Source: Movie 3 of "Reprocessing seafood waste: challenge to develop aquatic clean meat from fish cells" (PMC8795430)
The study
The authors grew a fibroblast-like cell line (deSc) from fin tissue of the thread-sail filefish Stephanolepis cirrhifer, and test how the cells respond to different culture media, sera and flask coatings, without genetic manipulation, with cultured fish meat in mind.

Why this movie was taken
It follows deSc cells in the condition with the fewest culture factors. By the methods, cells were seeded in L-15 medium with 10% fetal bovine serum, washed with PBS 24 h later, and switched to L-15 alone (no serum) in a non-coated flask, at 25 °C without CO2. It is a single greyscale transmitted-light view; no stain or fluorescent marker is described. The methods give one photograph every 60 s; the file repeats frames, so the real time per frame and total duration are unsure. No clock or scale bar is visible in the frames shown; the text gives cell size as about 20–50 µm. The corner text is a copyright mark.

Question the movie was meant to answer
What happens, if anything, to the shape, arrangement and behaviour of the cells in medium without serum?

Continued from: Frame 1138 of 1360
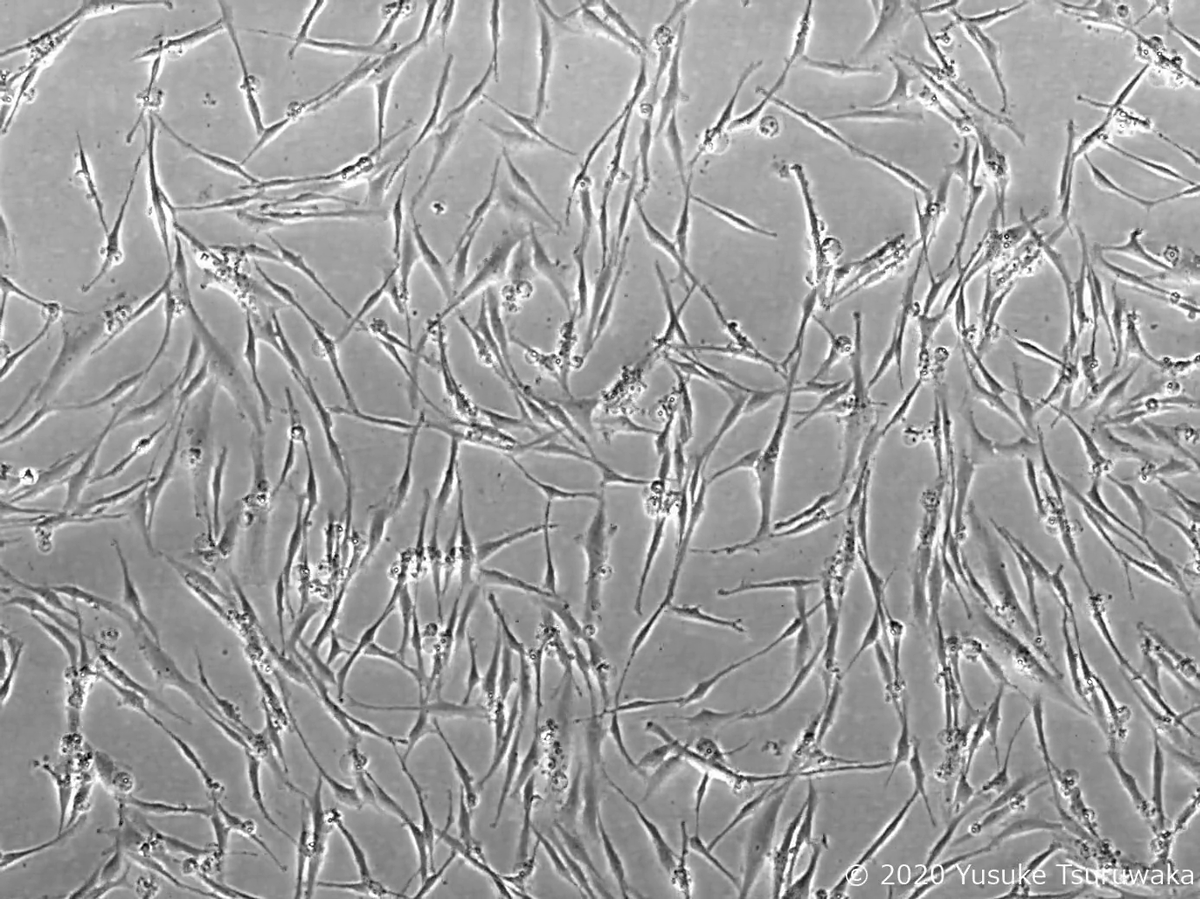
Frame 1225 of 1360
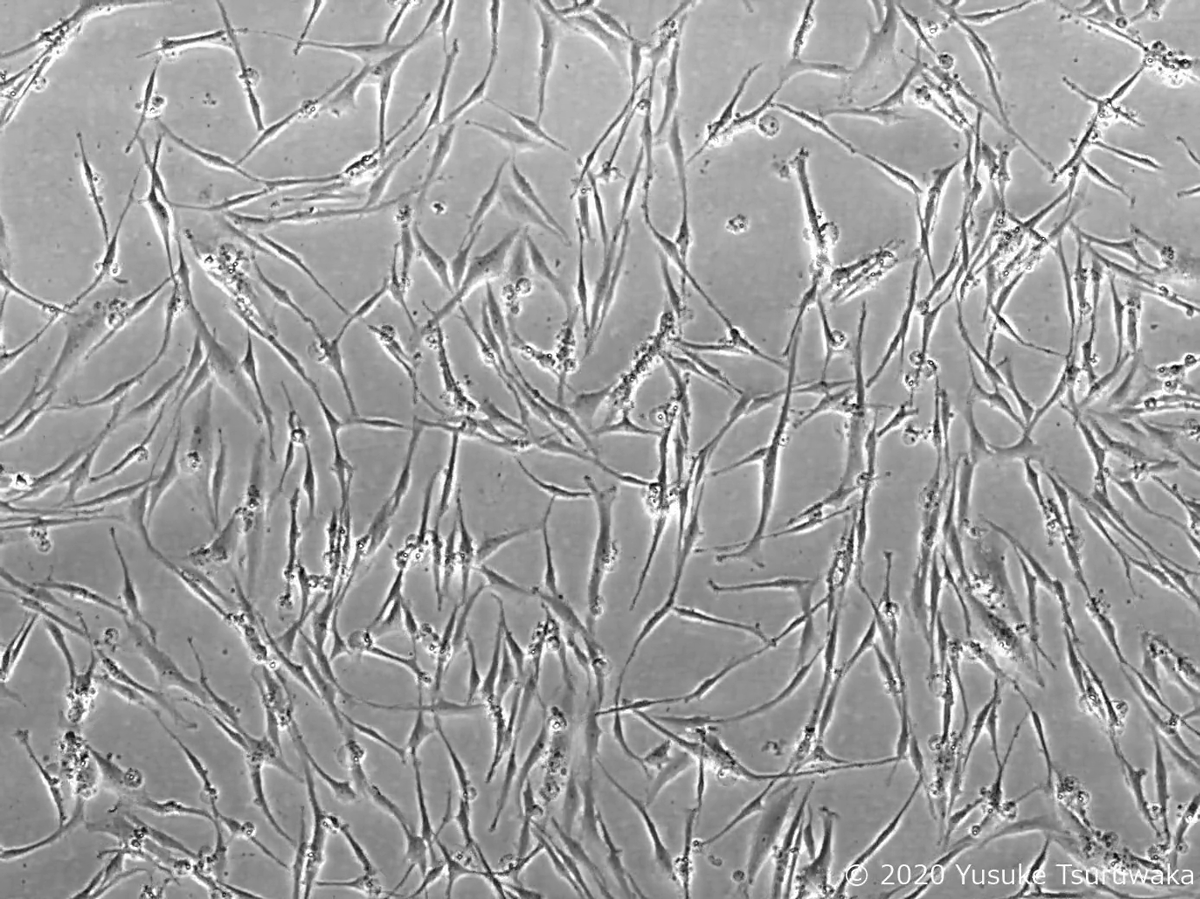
The deSc cells still move and rewire their contacts without serum, but one cell is lost from bare space. The isolated spindle left of the vesicle-topped cell, which had been lengthening toward its neighbours, suddenly collapses into a small, ragged granular body that stays there without pairing or re-spreading. Rapid collapse followed by a persistent remnant fits blebbing death better than mitosis. Lost anchorage and contact, together with weaker serum survival signalling, may have contributed, but one cell cannot establish the cause.

The granular strip in the centre draws out into a longer, narrower form along its neighbours. Its earlier contraction was therefore not terminal; renewed polarity is likely. In the right-hand mesh, slender processes now converge on the tip of a curved, arch-shaped cell, and below it a cell sends a thin process upward, so protrusion continues.

Vesicles accumulate over the broad flat cell in the lower right, from local blebbing or drifting debris. I see no secure division, which strengthens the impression of slowing.

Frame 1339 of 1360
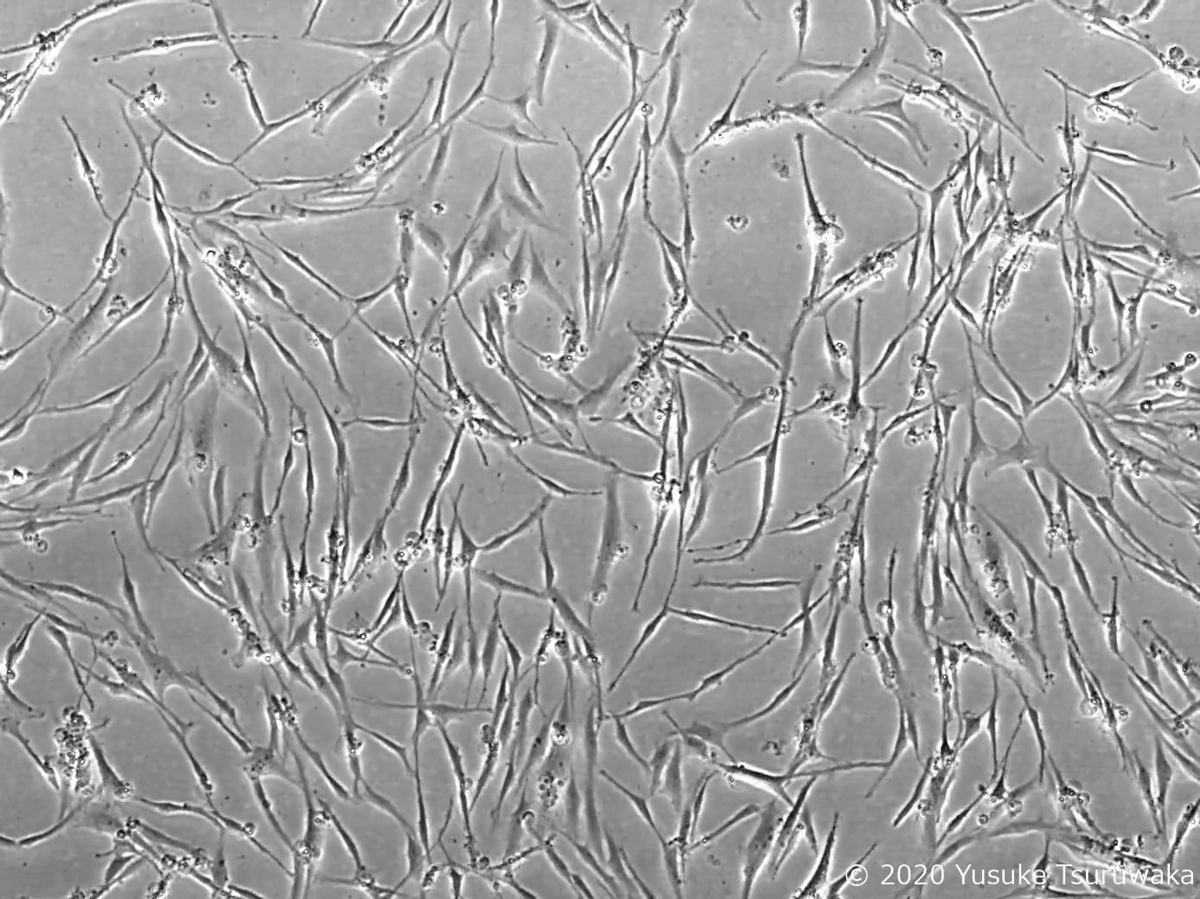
The deSc cells are still trading contacts without serum, mainly by withdrawing processes, and losing single cells, while the attached mesh persists. The branched cell near the upper left narrows and pulls in its downward leg, leaving a line of beads, as expected when tail tension pulls a process free and its retraction fibre fragments. Beside it, a slender vesicle-bearing cell quickly contracts into a vesicular body that stays compact to the end of the interval, so death is likely. A horizontal spindle nearby lengthens at both ends, showing that extension still works.

In the right-hand mesh, the slender cell spanning the round gap collapses at once into a ragged body beside the stream, which then swells into pale blebs and does not re-spread; this again fits death better than simple withdrawal of a process. The bridge across the long vertical cell later breaks. The central granular strip broadens again beneath scattered vesicles, so its earlier lengthening was not lasting repolarisation.

The collapsed cell in bare space never re-spreads, supporting death, whereas the arched cell's vesicular sphere disappears, favouring a drifting remnant. I again see no secure division; perhaps growth signals have faded, or the cells already committed to divide have finished.

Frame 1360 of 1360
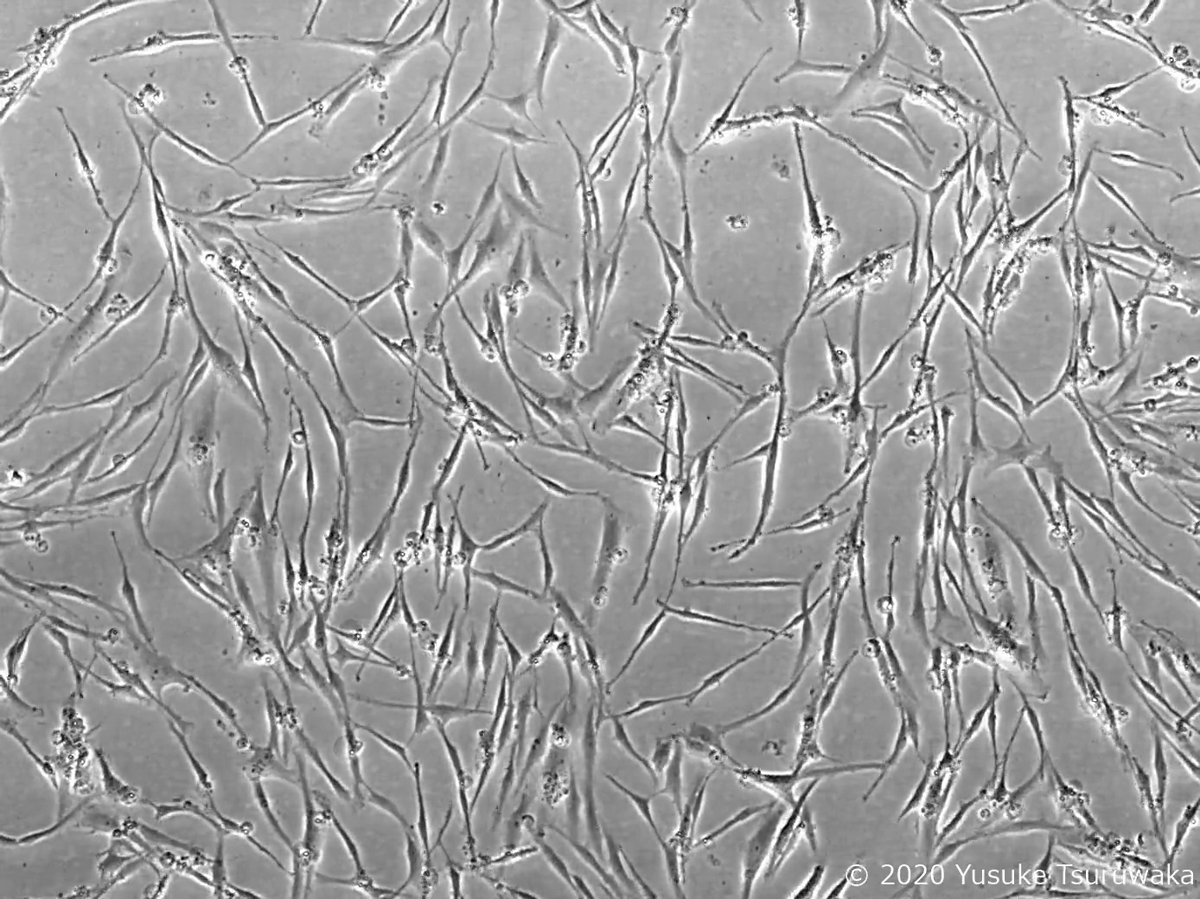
The deSc cells end the movie still attached and remodelling their processes, with no secure new division in this short interval. The long vertical cell below the vesicle-topped cell withdraws its foot: the thin extension running sideways breaks into a line of beads, then disappears, leaving a shorter, blunt tip. Actomyosin tension probably pulled the end inward while its last adhesions held, until the retraction fibre fragmented. Just below, a horizontal spindle pushes its free end slightly farther into bare space, so protrusion still balances withdrawal. In the lower central fan, a refractile spindle loses brightness and flattens without a visible daughter pair, while its granular neighbour becomes more compact.

The collapsed cell in bare space still has not re-spread, supporting death. Overall, serum-free L-15 supported attachment and movement throughout, many apparent divisions early that thinned out until none could be found in the last quarter, and scattered abrupt deaths that continued late. Without a serum control in this movie, these trends cannot be attributed to serum removal.

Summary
DeSc cells are adherent, fibroblast-like cells whose shape probably depends on actomyosin tension, integrin adhesion and microtubule-supported processes. In serum-free L-15 they kept a mesh and parallel streams of slender cells from frame 1 to frame 1360. Real times are uncertain, so I give frame numbers.

Up to about frame 600 the population divided often: about 22–34 candidate rounding events per 100 frames, most of those checked becoming two bodies that re-spread, often along the old process. This fits mitosis guided by retraction fibres. Identified divisions then fell to about ten per 100 frames in the 600s, six in the 700s and two in each of the next two hundreds; the last clear pair was at about frames 982–1000. Throughout, processes extended, met neighbours, let go and withdrew.

Cells also died one by one from the start. A spread cell collapsed abruptly into a ragged body and stayed as a granular, blebbed remnant, first by frame 28 and still at about 1180 and 1243, probably by blebbing death. At least two dividing pairs (about frames 205–229 and 625–650) died instead of spreading. Refractile vesicles, sparse in frame 1, were common by frame 733 and widespread at the end. The population stayed attached and motile while division faded and losses continued.

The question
Partly answered. Without serum, the cells stayed mostly spindle-shaped and attached, and the mesh and streams persisted while individual links were rearranged (frames 1, 316, 733, 1054 and 1360). Bare gaps did not fill: a texture-based estimate of cell-covered area went from about 66% to 63%. In the study's proliferation movie (medium not stated) the cells spread to nearly cover the field.

The supplement labels this movie differentiation to neural-like cells. The cells were already spindle- or three-pointed at frame 1, many thin beaded processes were retraction fibres, and no marker reports neural identity, so shape alone does not show it. In chemically induced rat mesenchymal stem cells, neuron-like shape arose without basic neuronal function (PMC2667250).

The movie cannot show that serum removal caused these trends: it has no matched control, no certain timescale and no markers for division or death. I did not count all cells, so net growth is unknown.

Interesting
1. Vesicles gather on particular attached cells, including the central broad cell, which became a vesicle-laden strip between frames 733 and 1054. They could be adhering debris, engulfed remnants or the cells' own blebs. Some come from collapsed neighbours; the origin of the rest is not clear. Membrane dye, annexin V and lysosomal markers, with confocal sections, would distinguish these.

2. Division faded to nothing detectable. A simple guess is that cells past the serum-dependent part of the cycle finished dividing and few new ones entered; used-up growth factors or damage could also explain it. I am confident of the fading, not of the cause. EdU pulses, a cell-cycle reporter and tracked counts beside a serum control would test this.

3. Daughters often re-spread along the mother's process, so retraction fibres may preserve the mesh and alignment, as in other cells where they carry a memory of interphase shape (PMC7614879). Two pairs died instead of spreading. Imaging labelled integrins and actin, then cutting the fibres by laser during rounding, would test whether daughters lose their direction or their survival.

